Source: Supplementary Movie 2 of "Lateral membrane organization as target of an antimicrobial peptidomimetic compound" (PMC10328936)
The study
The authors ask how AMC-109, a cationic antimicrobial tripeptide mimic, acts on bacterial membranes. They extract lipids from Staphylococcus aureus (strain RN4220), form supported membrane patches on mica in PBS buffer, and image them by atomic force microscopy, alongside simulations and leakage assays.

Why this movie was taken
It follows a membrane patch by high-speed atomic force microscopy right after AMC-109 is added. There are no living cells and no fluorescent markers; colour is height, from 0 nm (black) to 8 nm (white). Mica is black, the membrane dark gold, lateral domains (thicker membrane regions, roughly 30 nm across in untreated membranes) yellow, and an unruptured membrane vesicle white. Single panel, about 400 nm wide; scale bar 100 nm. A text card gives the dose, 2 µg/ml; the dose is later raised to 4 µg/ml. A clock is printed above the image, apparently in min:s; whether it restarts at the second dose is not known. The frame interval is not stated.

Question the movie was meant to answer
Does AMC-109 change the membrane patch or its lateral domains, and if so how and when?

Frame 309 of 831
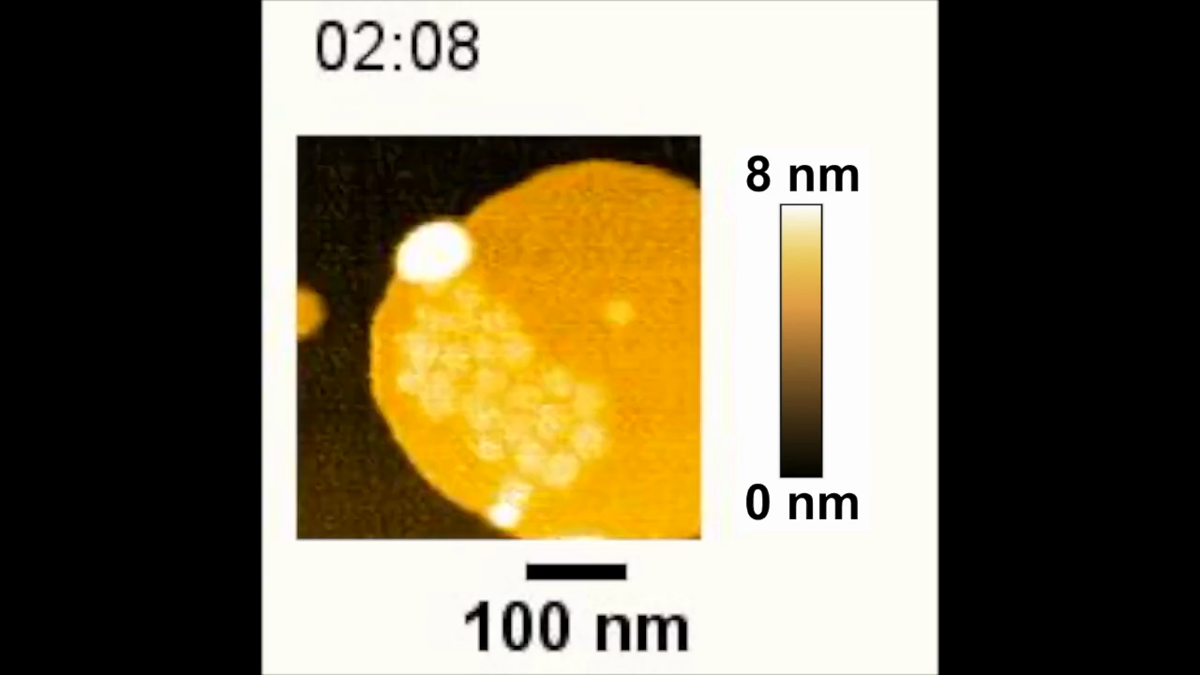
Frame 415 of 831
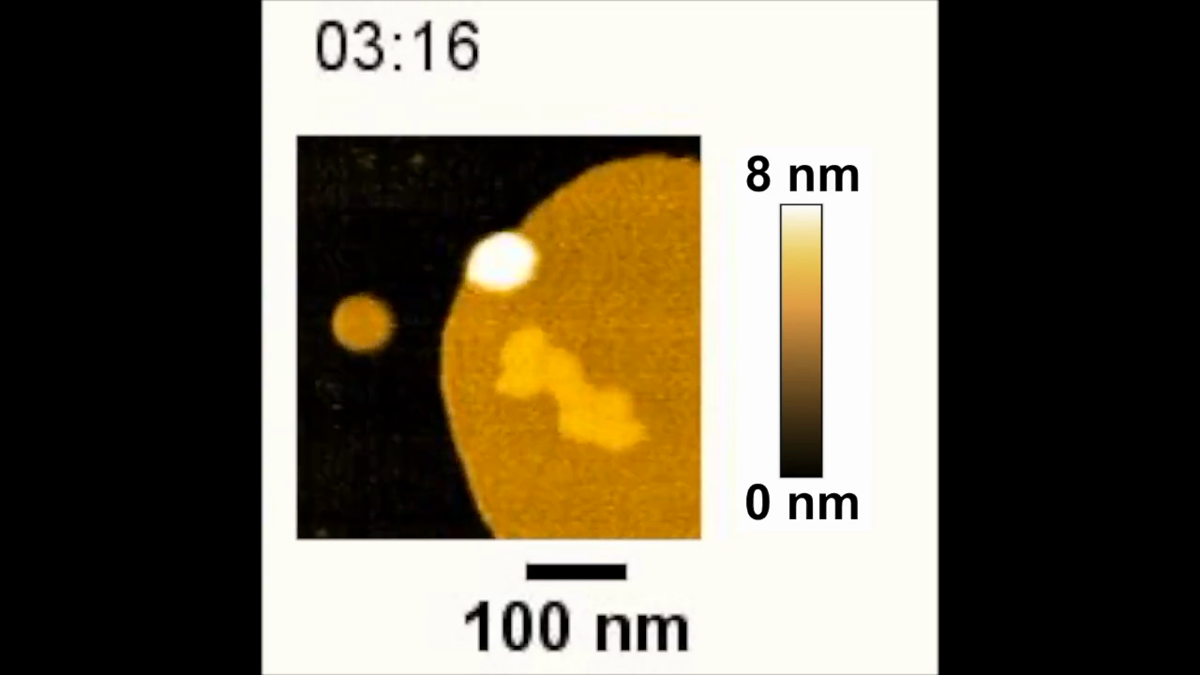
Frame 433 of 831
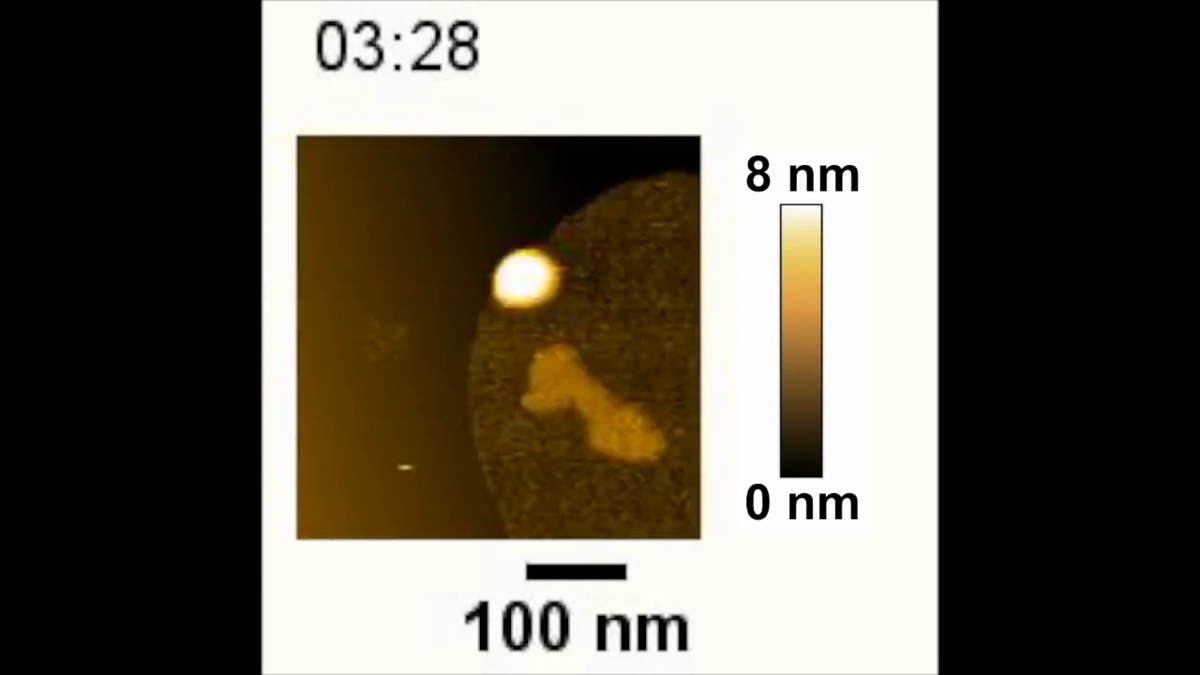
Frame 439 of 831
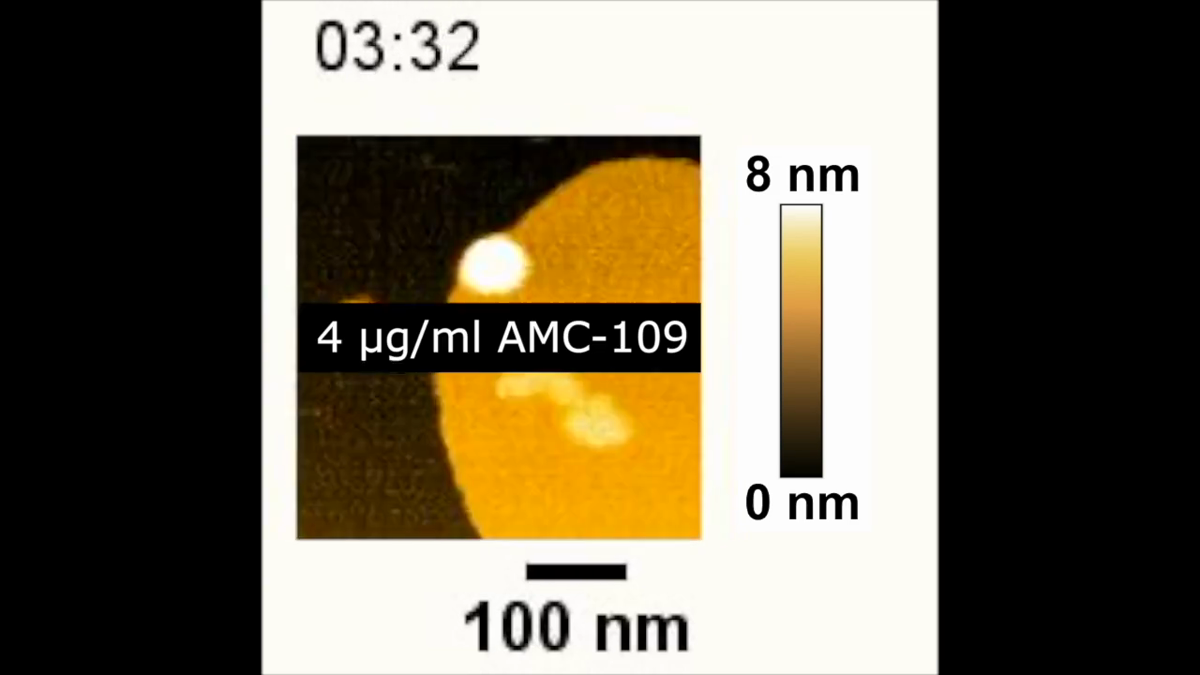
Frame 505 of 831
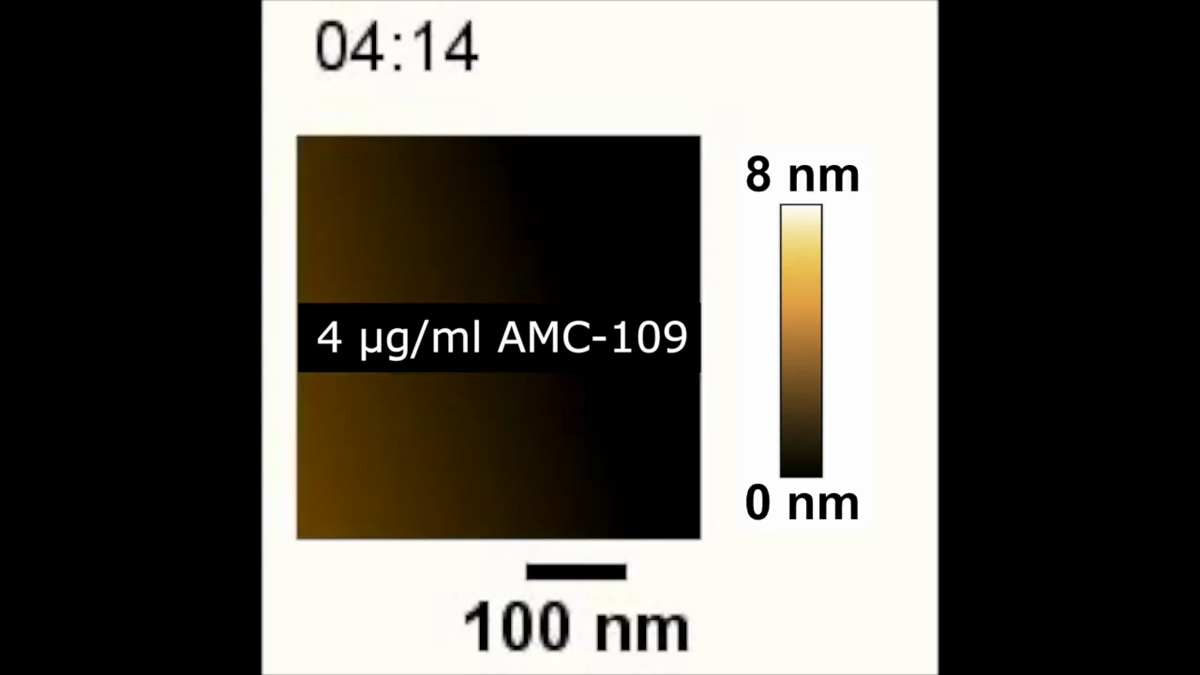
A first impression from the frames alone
Late remnants outlive an early island of similar or larger size despite the higher dose. Seen: the early island, about 30 nm wide, goes from distinct at 02:08 to gone by 02:32 at 2 µg/ml. The small late island is about 25 nm or less from 05:12, yet leaves a trace to 07:42 under the 4 µg/ml label, and the larger island keeps a two-lobed core. Size and dose alone would predict the opposite order. Inference: the survivors may have a different composition, such as tightly packing lipid concentrated by selective loss, or may be drug-lipid clusters. The summary notes persistence but does not use the early island as an internal comparison.

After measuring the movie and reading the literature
Last membrane islands outlast an earlier similar-sized one
In one drug-treated membrane patch, one isolated island about 30 nm wide collapsed within seconds to a trace that then faded, whereas both islands left at the end shrank far more slowly at a higher nominal dose and were still visible when the movie stopped; the cause is untested.

No cause could be tested here. There is one patch, one early island and two late ones, no chemical or mechanical map, and no second AMC-109 membrane movie.

What is seen is solid. The early island, one domain wide, kept roughly its size for nearly two minutes and then fell from about 28 nm to under 10 nm in about five seconds. A faint trace stayed detectable until about 02:26-02:30 and was absent in 0 of 7 detections after 175 s. The first reader's 02:32 is therefore a reasonable time of disappearance. The small late island, measured the same way, went from about 30 to 14-17 nm over more than a minute and was detected in 79 of 79 images to 462 s; the larger island shrank from 47 to 31 nm. Edge retreat was at least ten times slower late than early, although the nominal dose had doubled.

The larger island's relative height rose because the membrane around it thinned: its top stayed at 5.2-5.7 nm. I infer that it is still thick domain. The supplement's phrase 'complete dissolution of the remaining domains' does not match the last images of the movie.

Several results weaken any stronger claim. The early island also stayed nearly fixed, so being held in place does not explain survival. It also left a trace, so traces are not special to the late islands. It vanished when about half the strip had gone, so it was a typical domain, and choosing the last two islands selects long survivors. The late islands were sheltered inside the strip until it broke up, and the printed dose is not the local dose; size and dose therefore do not strictly predict the opposite order. In the BAK movie, small dots outlive bigger clusters, but two of the three are there before BAK is added and stay fixed. They show that fixed objects occur in such samples and are not a repeat.

The most economical account is that dissolution slows late, perhaps as drug uptake nears charge saturation, which the paper infers from simulation. A resistant composition or drug-lipid clusters remain possible and untested.

Figures 2b and 6 show pieces of this without discussion in the passages read; Figs S3-S6 do not address it. The nearest other paper opened reports slowing, then dissolution, with another drug. What is left is a measured contrast in a single patch, of modest interest.

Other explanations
1. Ordinary lifetime spread plus survivor selection, about 25%. For: E went when about half the strip had gone, so it is near the median; comparing n=1 with the two last survivors guarantees that the survivors lived longer. Against: a tenfold slower edge is more than lifetime ranking alone. Untested: individual strip domains were not tracked.
2. Different composition, about 15%. For: rate contrast at matched size, A keeps full height. Against: no chemical or mechanical contrast; n=1 against 2.
3. Drug-lipid clusters or aggregates, about 10%. For: A stands about 2.5 nm high late, near the paper's 2.75 nm aggregates; the vesicle leaves a similar speck. Against: A and B descend continuously from the strip, and A's rise matches background thinning. Untested chemically.
4. Fixed objects or imaging effects, about 5%. For: in BAK 2 of 3 surviving dots pre-exist and are fixed; B's 14-18 nm floor may be set by the tip; scan streaks rise late. Against: A is large and B shrank from a full-size domain. A small fixed object under B in its last minute is not excluded.

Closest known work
Nearest opened besides the source: PMC11440642 (keyword passages; same group, N-alkylamide 3d on S. aureus lipids): domains slow, cluster and stop, then dissolve, and the membrane spreads. Same: slowing of domains and later dissolution; aggregates on the membrane offer a rival. Differs: another drug, and no within-patch comparison of island lifetimes or late remnants in the passages read. PMC10328936 (source, opened by keyword): same movie, reported as gradual then complete dissolution. Left as new: a measured early-late contrast in one patch and the persistence of two islands to 462 s. PMC13629676, PMC12735085 and PMC10672887 were seen only as abstracts. No match in six searches (31-34, 38, 39) is weak evidence of absence.

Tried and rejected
Against my first reading: (a) the BAK dots looked like a repeat, but 2 of 3 pre-exist the drug; (b) I first called the early island gone at 02:14, but a faint trace lasts to about 02:26-02:30; (c) the early island was also stationary and still dissolved; (d) vertical A-disc offsets scatter by 31-49 nm, partly from image distortion or segmentation, so only horizontal offsets are used. Automated late trackers failed and gave false non-detection after 345 s; replaced by hand-keyed positions with local search. Strip areas jump with colour changes, so only the trend is used. First BAK seeds were wrong. A and B were not measured during 211-290 s (label and saturated images).

